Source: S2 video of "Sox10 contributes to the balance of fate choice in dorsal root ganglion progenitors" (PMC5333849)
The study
DRGs contain sensory neurons and glia, both derived from neural crest. The authors use sox10 mutant zebrafish, transgenic reporters, marker staining and Notch inhibitors to ask how the two fates are chosen. The baz1 allele changes one amino acid (V117M) in the DNA-binding HMG domain of Sox10.

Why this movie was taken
It follows neuronal specification live in a baz1 mutant; a companion movie shows the wild-type background. Green (cytoplasmic) is GFP from a sox10 promoter, labelling early neural crest cells including nascent DRG cells. Red (nuclear) is RFP from a neurog1 promoter; its onset in a green cell indicates neuronal specification. Single panel: confocal 3D rendering in a gridded box, about four trunk segments of an anaesthetised, agarose-mounted embryo, presumably lateral view, dorsal up, anterior left. Filming starts at about 36 hours post-fertilisation, one frame every 30 min, printed clock 0.0 to 20.0 hrs. No scale value is given. White arrows mark a subset of DRG sensory neurons.

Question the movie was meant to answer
In this mutant, do nascent DRG cells switch on the neurog1 reporter, and if so when, where and in how many cells?

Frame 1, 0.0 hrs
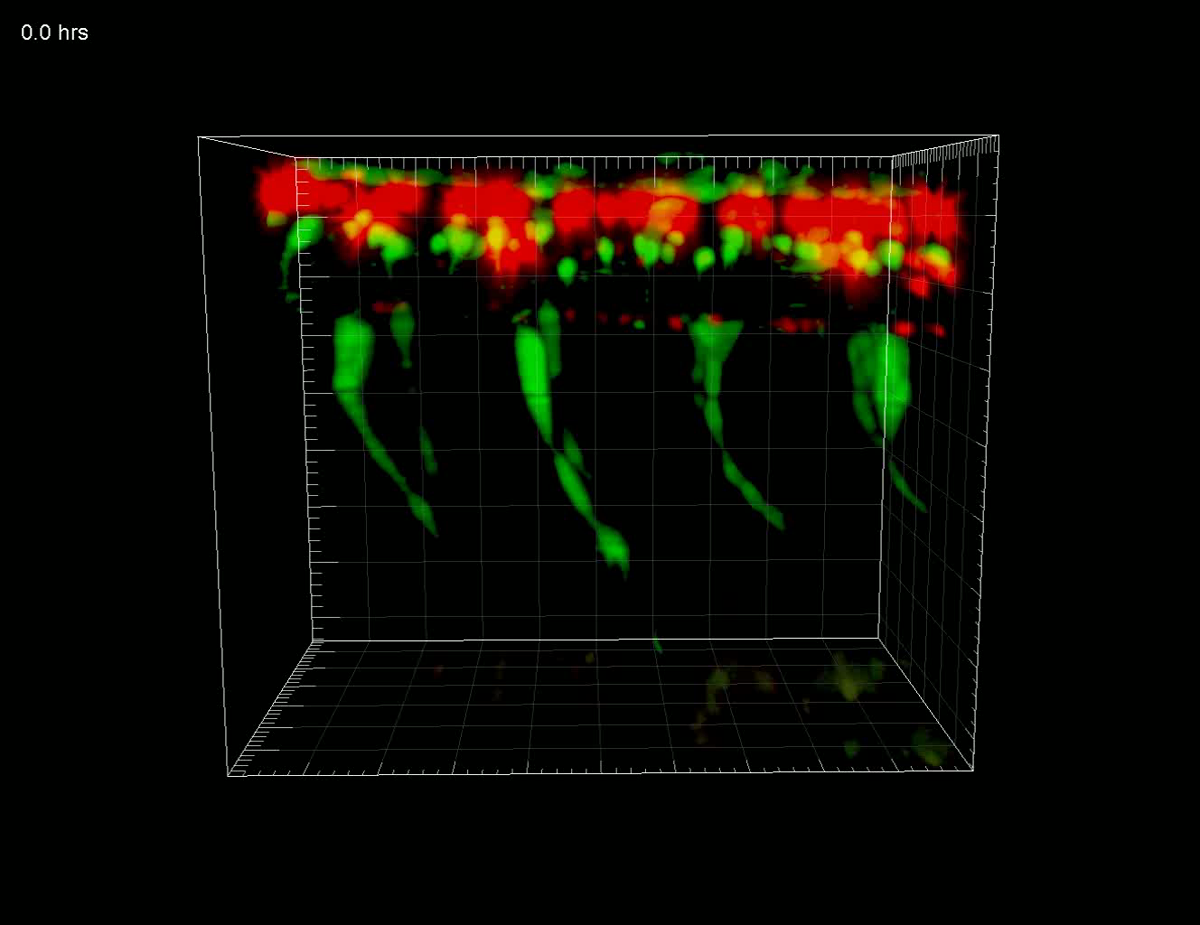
Trunk neural crest cells leave the dorsal neural tube and migrate ventrally between it and the somites, one stream per segment. Some halt beside the neural tube and coalesce into a DRG, where progenitors become sensory neurons or glia; others continue ventrally. In work on other sox10 alleles, strong loss of function removes most DRG neurons, because Sox10 helps induce neurog1, the proneural gene that commits cells to the sensory fate. Notch signalling between neighbours normally restrains how many cells take that route. This movie tests whether progenitors carrying the V117M protein still make that commitment.

At about 36 hpf, the mutant crest has migrated and formed segmental groups: four sox10:GFP streams each have a broad dorsal mass, probably the nascent DRG, and most taper into a thin chain reaching ventrally. The fainter partners beside some streams are probably their contralateral counterparts. The neurog1 reporter is already strong in the dorsal spinal cord, presumably in Rohon-Beard and other neurons, where some cells carry both reporters. No clear RFP-positive nucleus lies within the DRG masses, so specification is not yet detectable. The small RFP spots at their upper edge continue between segments, so they more likely belong to the ventral spinal cord, although overlap in depth leaves some ambiguous.

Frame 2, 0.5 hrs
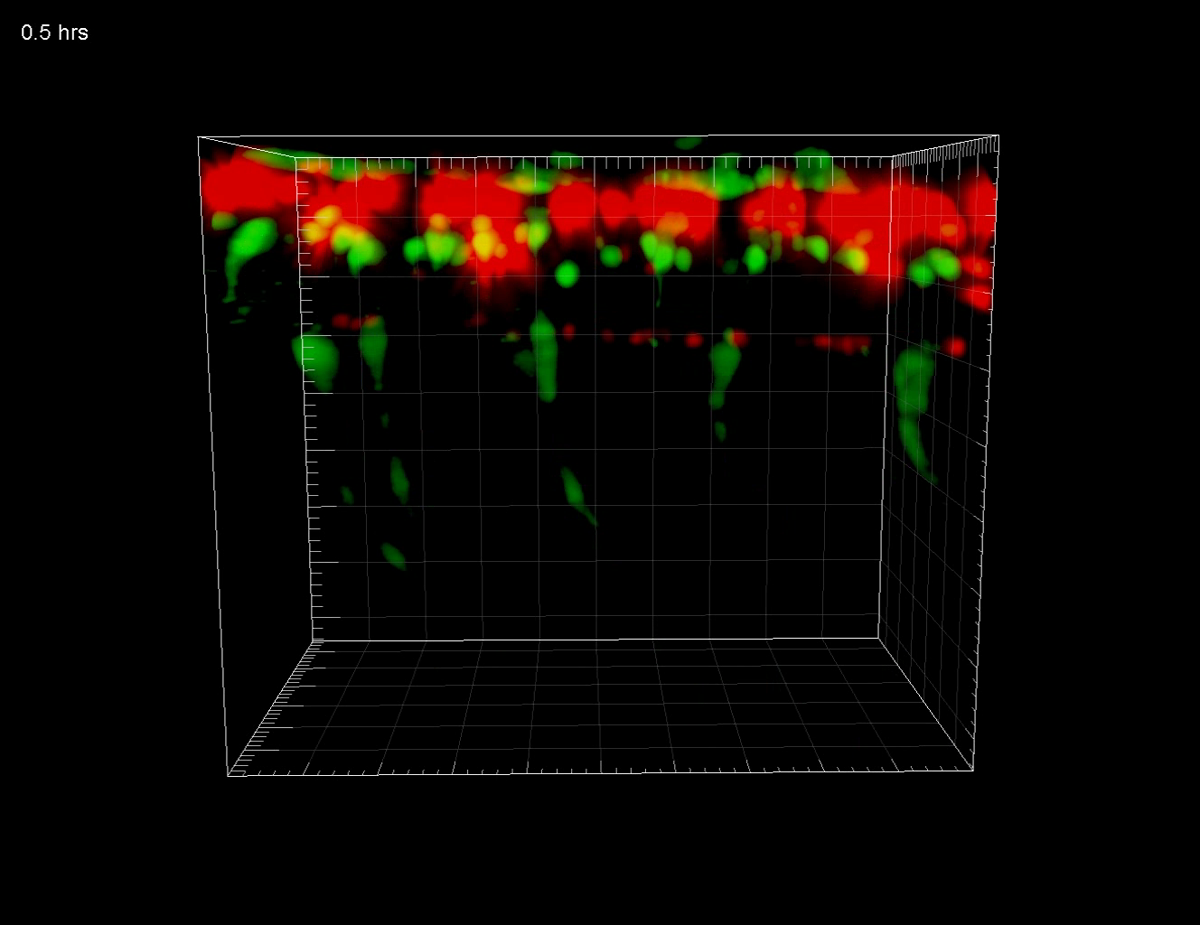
The mutant crest shows no identifiable fate change in this half hour: no sox10:GFP cell in a DRG position has gained a clear neurog1:RFP nucleus. The bright near-side streams have shrunk or vanished in several segments at once, but this is unlikely to be death or retreat of the crest. Spinal cord cells at the two ends have spread apart in the rendering and kept their reporters, as expected if the embryo moved in depth toward the viewer and the near-side streams were cut out of the imaged volume.

The fainter partners in the first two segments persist, which supports their lying deeper, probably on the contralateral side. The DRG groups now visible may therefore not all be those seen at the start, so their numbers cannot be compared directly. The small RFP spots still follow the lower cord between segments, so those touching the DRG tops, including one in the third segment, remain ambiguous.

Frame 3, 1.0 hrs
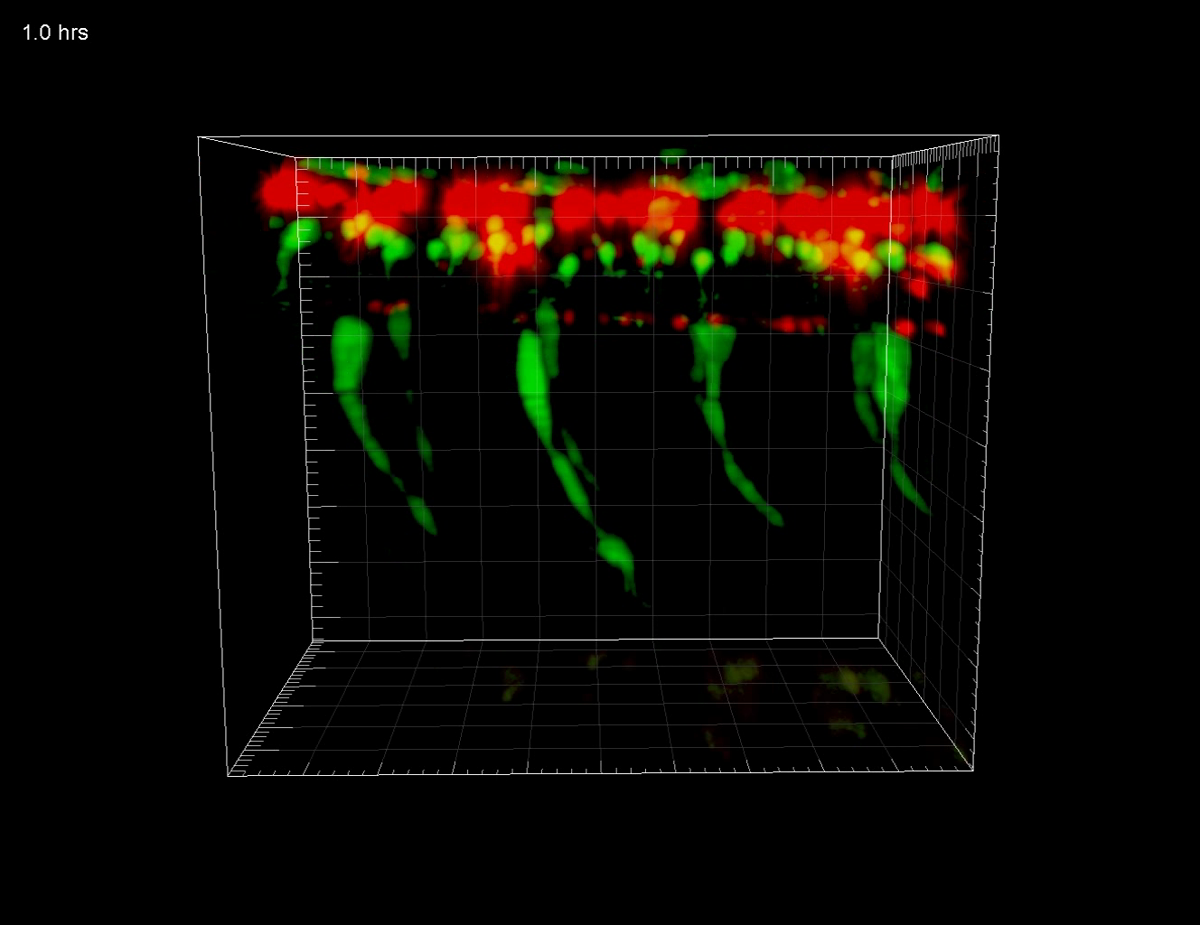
The mutant crest is still arranged as intact segmental streams and still shows no detectable neuronal specification. The near-side sox10:GFP groups are back in all four segments, each with a broad dorsal mass, the probable nascent DRG, and a ventral chain of elongated cells. Crest could not have rebuilt all of these together in 30 minutes, and the cord cells at both ends have moved back together. This strongly supports the earlier reading that the streams had left the imaged volume rather than died or retreated.

The chains slant caudally as they descend, probably following the ventral somite. They suggest that V117M Sox10 still supports migration along this route, although no individual cell can be tracked.

No GFP-positive DRG mass contains a clear neurog1:RFP nucleus. In the first two segments the near-side masses lie below the row of small RFP spots, which favours a spinal cord origin for that row. Spots touching the first segment's fainter partner and the third segment's DRG top remain ambiguous.

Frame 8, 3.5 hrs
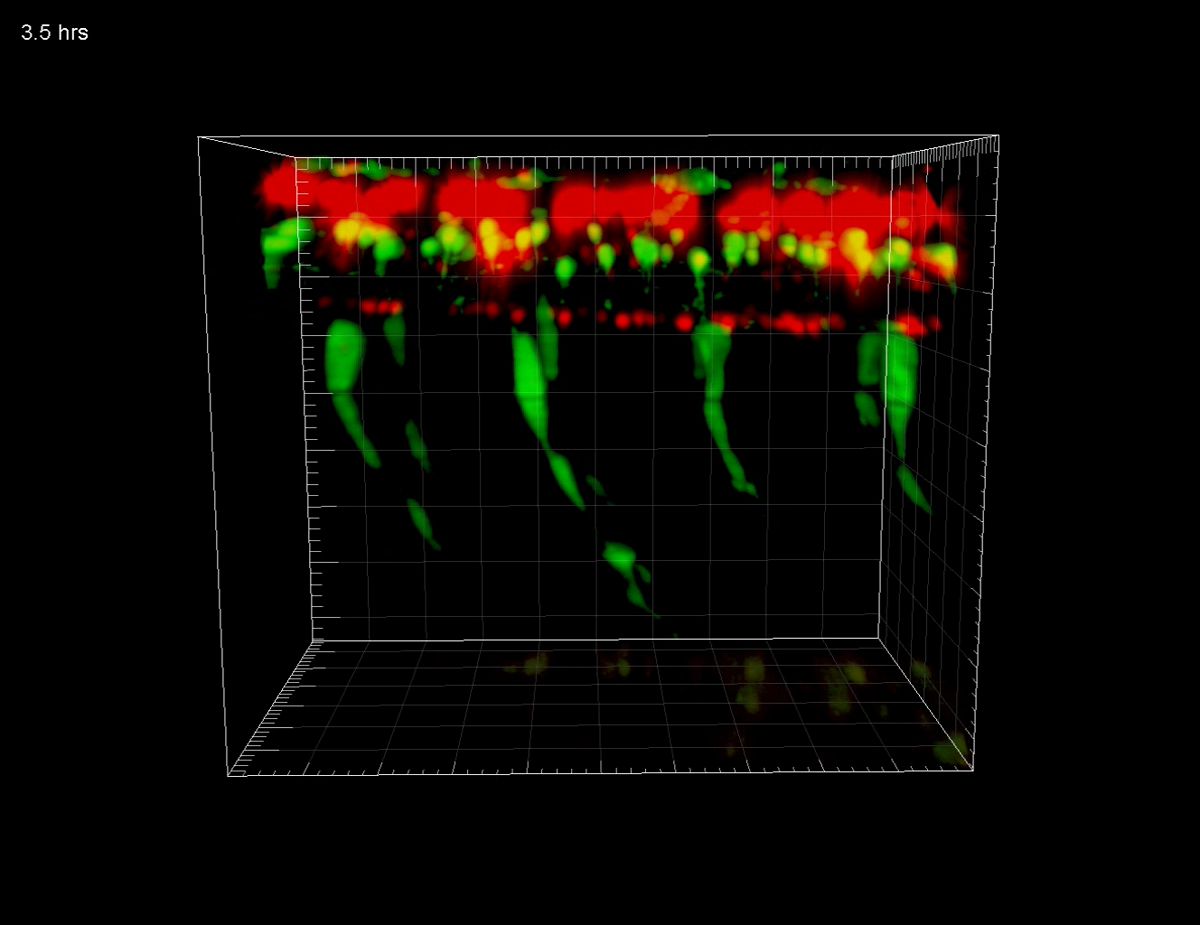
The mutant crest is resolving from continuous streams into compact dorsal groups and separate ventral cells. In the first two segments the thin links in the near-side chains disappear by about 2 hrs, while the cells beyond them stay nearly in place; the second segment's ventral cell then extends processes farther ventrally. The third chain's tip shortens gradually, and a gap nearly opens below the fourth group's mass. Cells probably lose contact as some settle and others continue ventrally, though fading of sox10:GFP in linking cells could look similar. The dorsal masses persist, so these progenitors survive and hold the DRG position despite V117M.

A first trace of sensory commitment may now be visible. A faint neurog1:RFP tint appears within the first near-side mass at 3.0 hrs, about a third of the way down and well below the cord row, and is slightly stronger at 3.5 hrs. It is too weak to outline a nucleus, so it needs to persist before it counts. The row of RFP spots has gained and brightened members between segments, as expected if neurons in the lower spinal cord are accumulating reporter. Spots overlapping the third and fourth DRG tops remain ambiguous.

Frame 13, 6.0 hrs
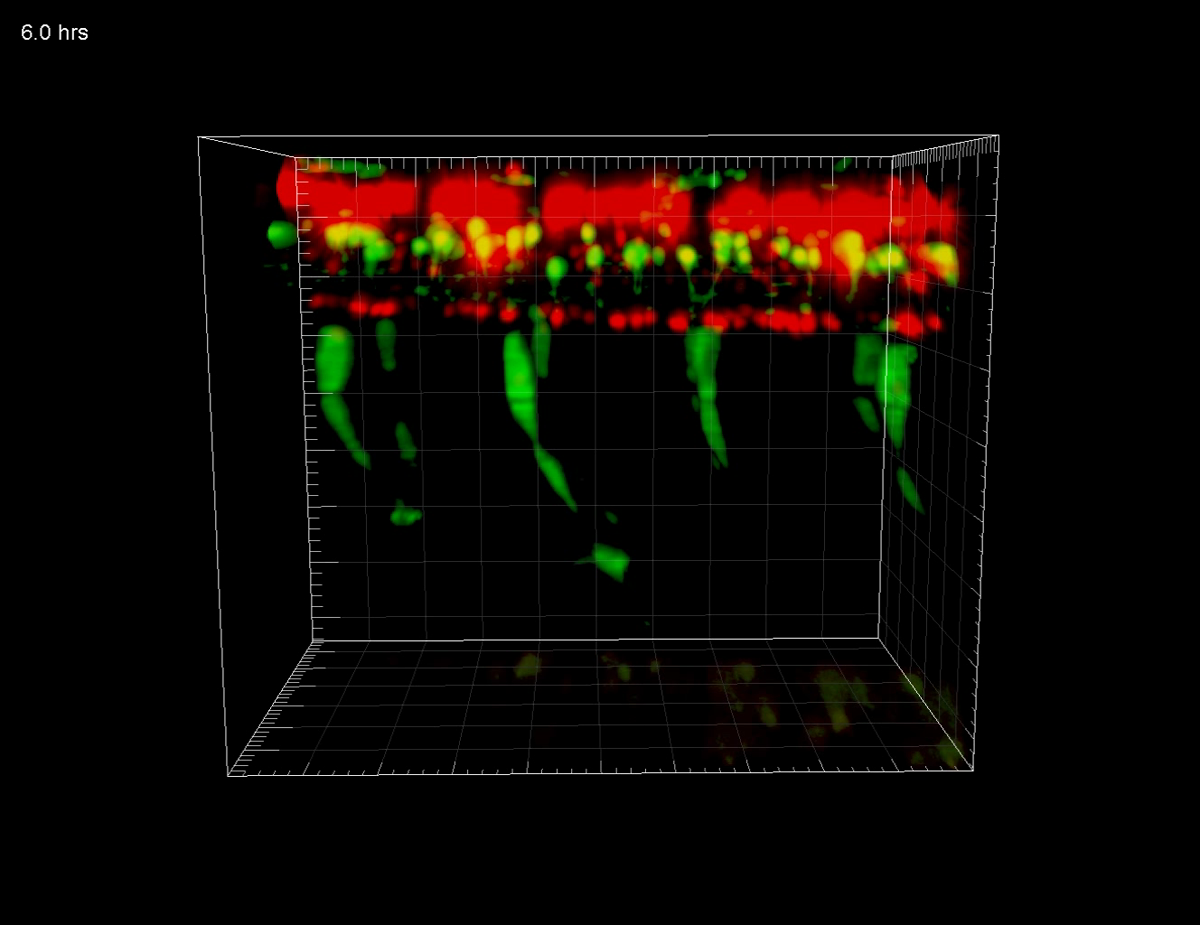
The first DRG progenitors in this mutant are probably switching on neurog1, so the V117M protein has not completely blocked sensory commitment. In the first near-side mass, the neurog1:RFP tint has strengthened over successive time points and shifted dorsally through the group, from about a third of the way down to its dorsal edge, still below the cord's RFP row. The labelled cell has therefore probably changed place within the ganglion while its reporter accumulated. Fainter spots arose deep within the second mass from about 4.0 hrs and the fourth from about 5.0 hrs; both have grown steadily, though they remain weak. RFP must accumulate and mature, so commitment would precede these signals. Most of each mass remains sox10:GFP-positive without obvious RFP.

More ventrally, migration seems to be stalling. The deepest cells of the first two segments stay at about the same level but lose their ventral processes; they shorten, and the second extends a process rostrally, perhaps on reaching a target or changing route. The third chain retracts its tip, while the fourth mass separates more clearly from its ventral cell.

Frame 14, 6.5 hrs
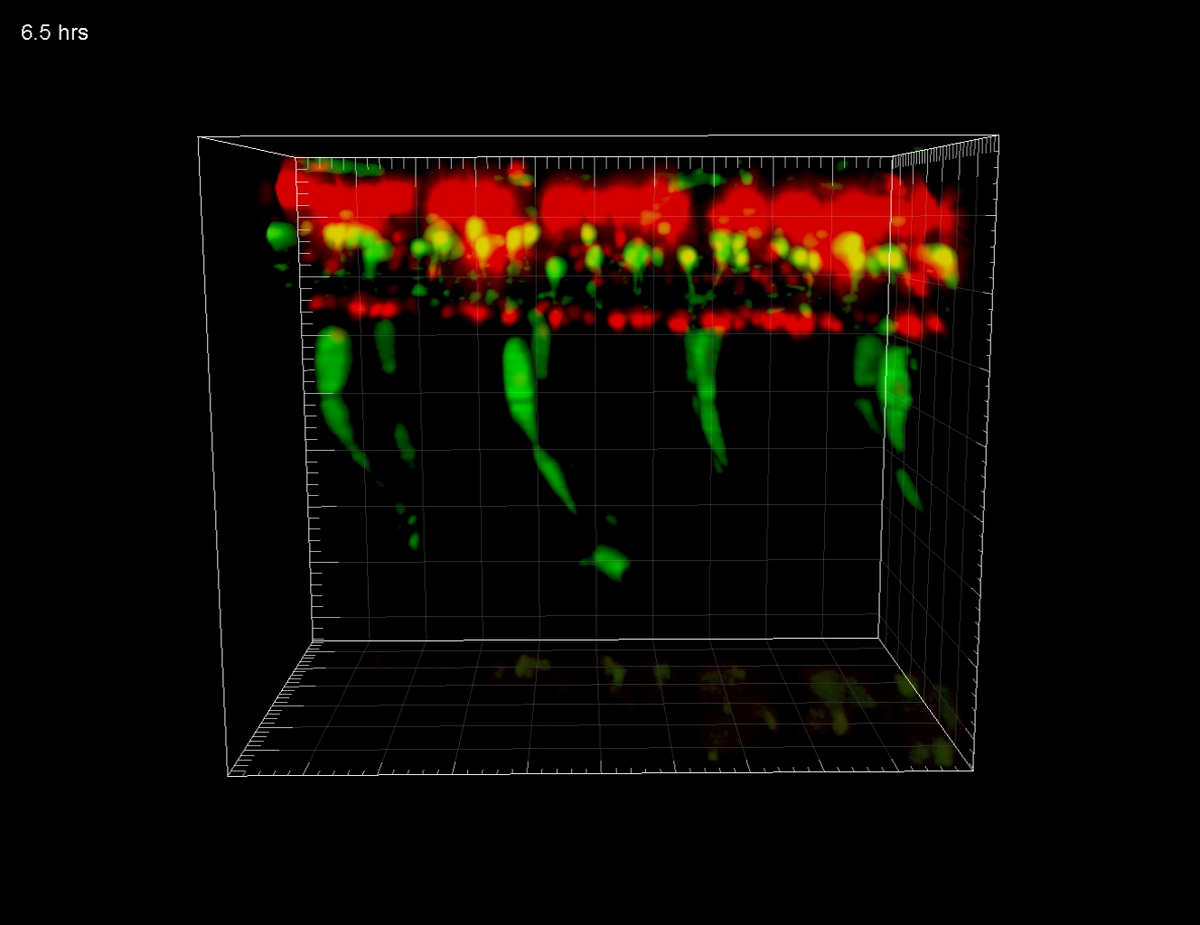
Neuronal commitment is advancing slowly in the mutant DRGs. The neurog1:RFP patch at the dorsal edge of the first near-side mass persists, as do the weaker tints within the second and fourth masses, which makes chance flicker less likely. RFP is also slightly clearer near the top of the second segment's fainter partner, although a cord cell overlapping it in depth could contribute. Each signal is confined to a small part of its group, so most progenitors still show only sox10:GFP.

The larger change is ventral. The first segment's deepest crest cell, compact at 6.0 hrs, is replaced by several small GFP-positive pieces strung dorsoventrally, while the near-side chain above sends a thin tip toward them. The cell may have stretched into a process too thin to render continuously, or it may be fragmenting as it dies; crest cells failing to specify do die in other sox10 mutants. One interval cannot decide. The second segment's deepest cell holds its position, so any stall is not uniform.

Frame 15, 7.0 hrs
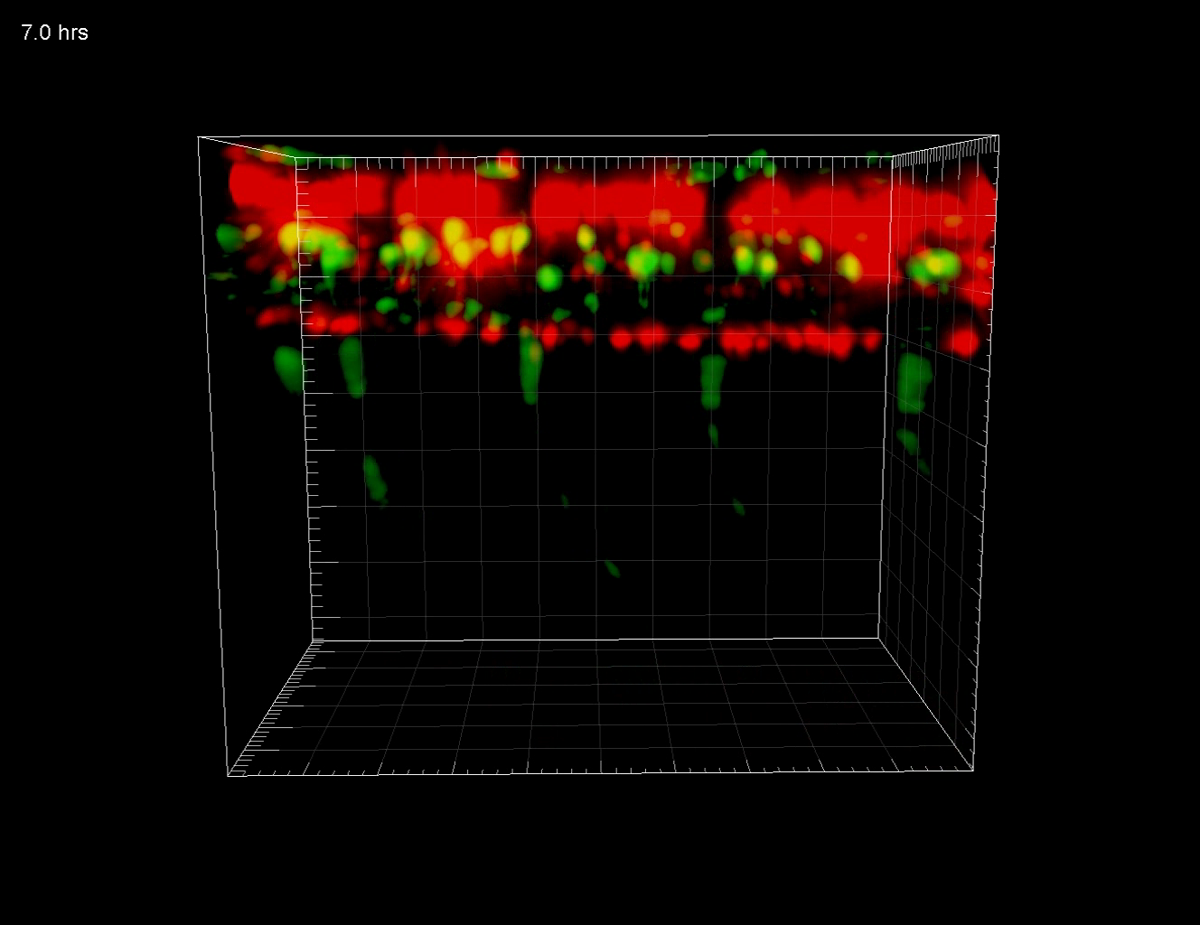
The mutant crest has probably not died or dispersed: the embryo seems to have moved toward the viewer again, as at 0.5 hrs, leaving most near-side DRG cells outside the imaged volume. Cord cells at both ends spread apart in the rendering as the near-side masses of the second to fourth segments, with their ventral chains, vanish together. The fainter, probably contralateral groups remain in all four segments, while a dimmer remnant of the first near-side mass may persist.

The loss exposes the deeper groups. The second segment's still carries a distinct neurog1:RFP patch near its dorsal edge, shifting with the group, which makes a DRG nucleus more likely than a cord cell overlapping it. The remaining third group lies just below the cord's RFP row and shows no clear RFP, nor does the fourth. Specification therefore appears uneven between segments, but near-side groups cannot be scored now. Nor can this frame decide between stretching and death for the first segment's broken ventral cell, whose pieces have vanished.

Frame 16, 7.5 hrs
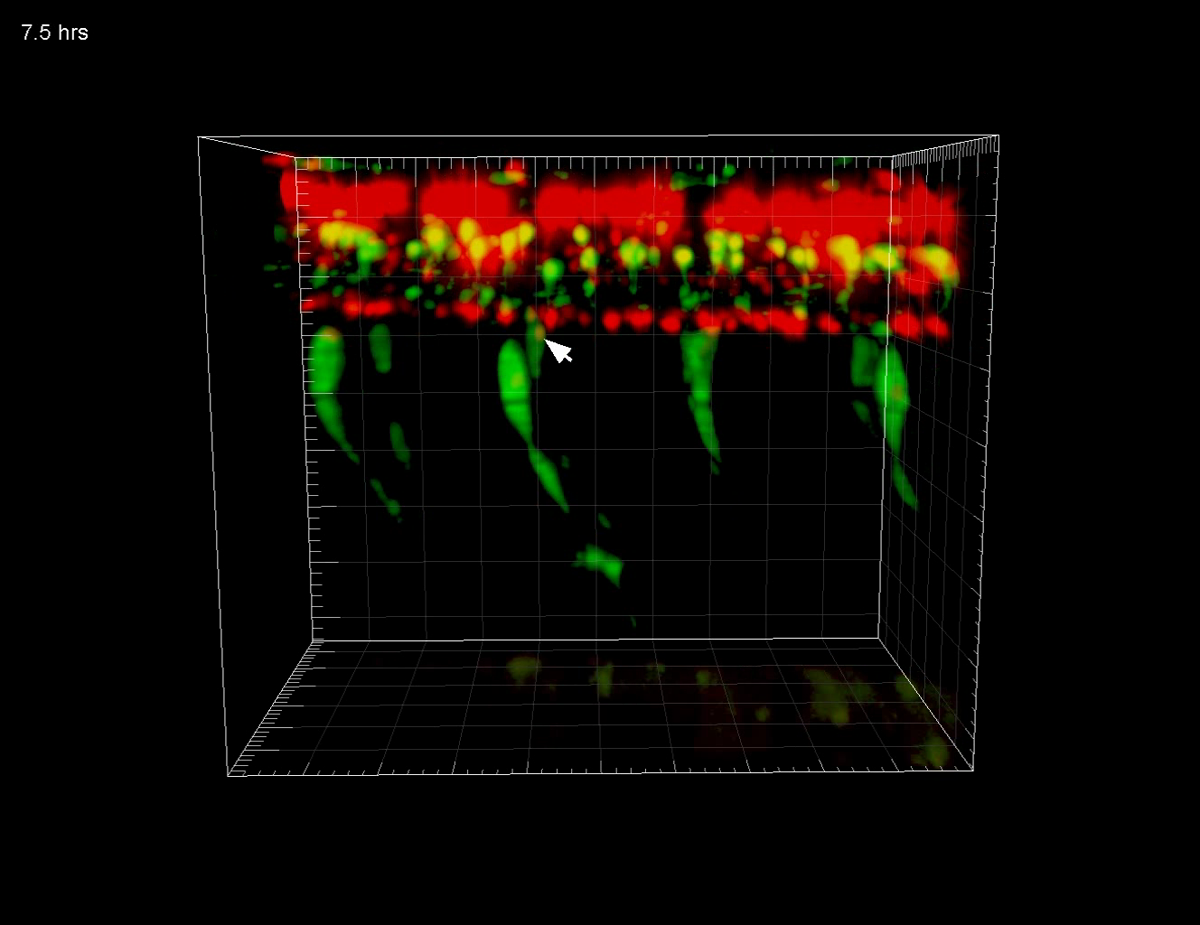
At about 43.5 hpf, a V117M mutant DRG progenitor has visibly entered the sensory neuron route: the authors' first arrow marks the neurog1:RFP patch near the dorsal edge of the second segment's deeper group. The patch still sits below the cord's RFP row after the group shifted, strengthening the DRG assignment made at 7.0 hrs. It was present before the arrow, so the arrow does not date onset. The weak signal probably reflects RFP still accumulating, or signal lost with depth.

The near-side streams are back in all four segments, confirming displacement rather than death. Their RFP is limited to a tint at the first mass's dorsal tip, a faint one within the second and a small patch midway down the fourth; the third's overlaps the cord row. Most progenitors remain sox10:GFP-only.

Ventrally, the second segment's deepest cell reappears with its rostral process. The first segment's deepest crest is again mostly one piece, a small rounded body with a thin process reaching dorsally toward the chain. This favours a cell that had stretched thin over one that was fragmenting, although a neighbour could have taken its place.

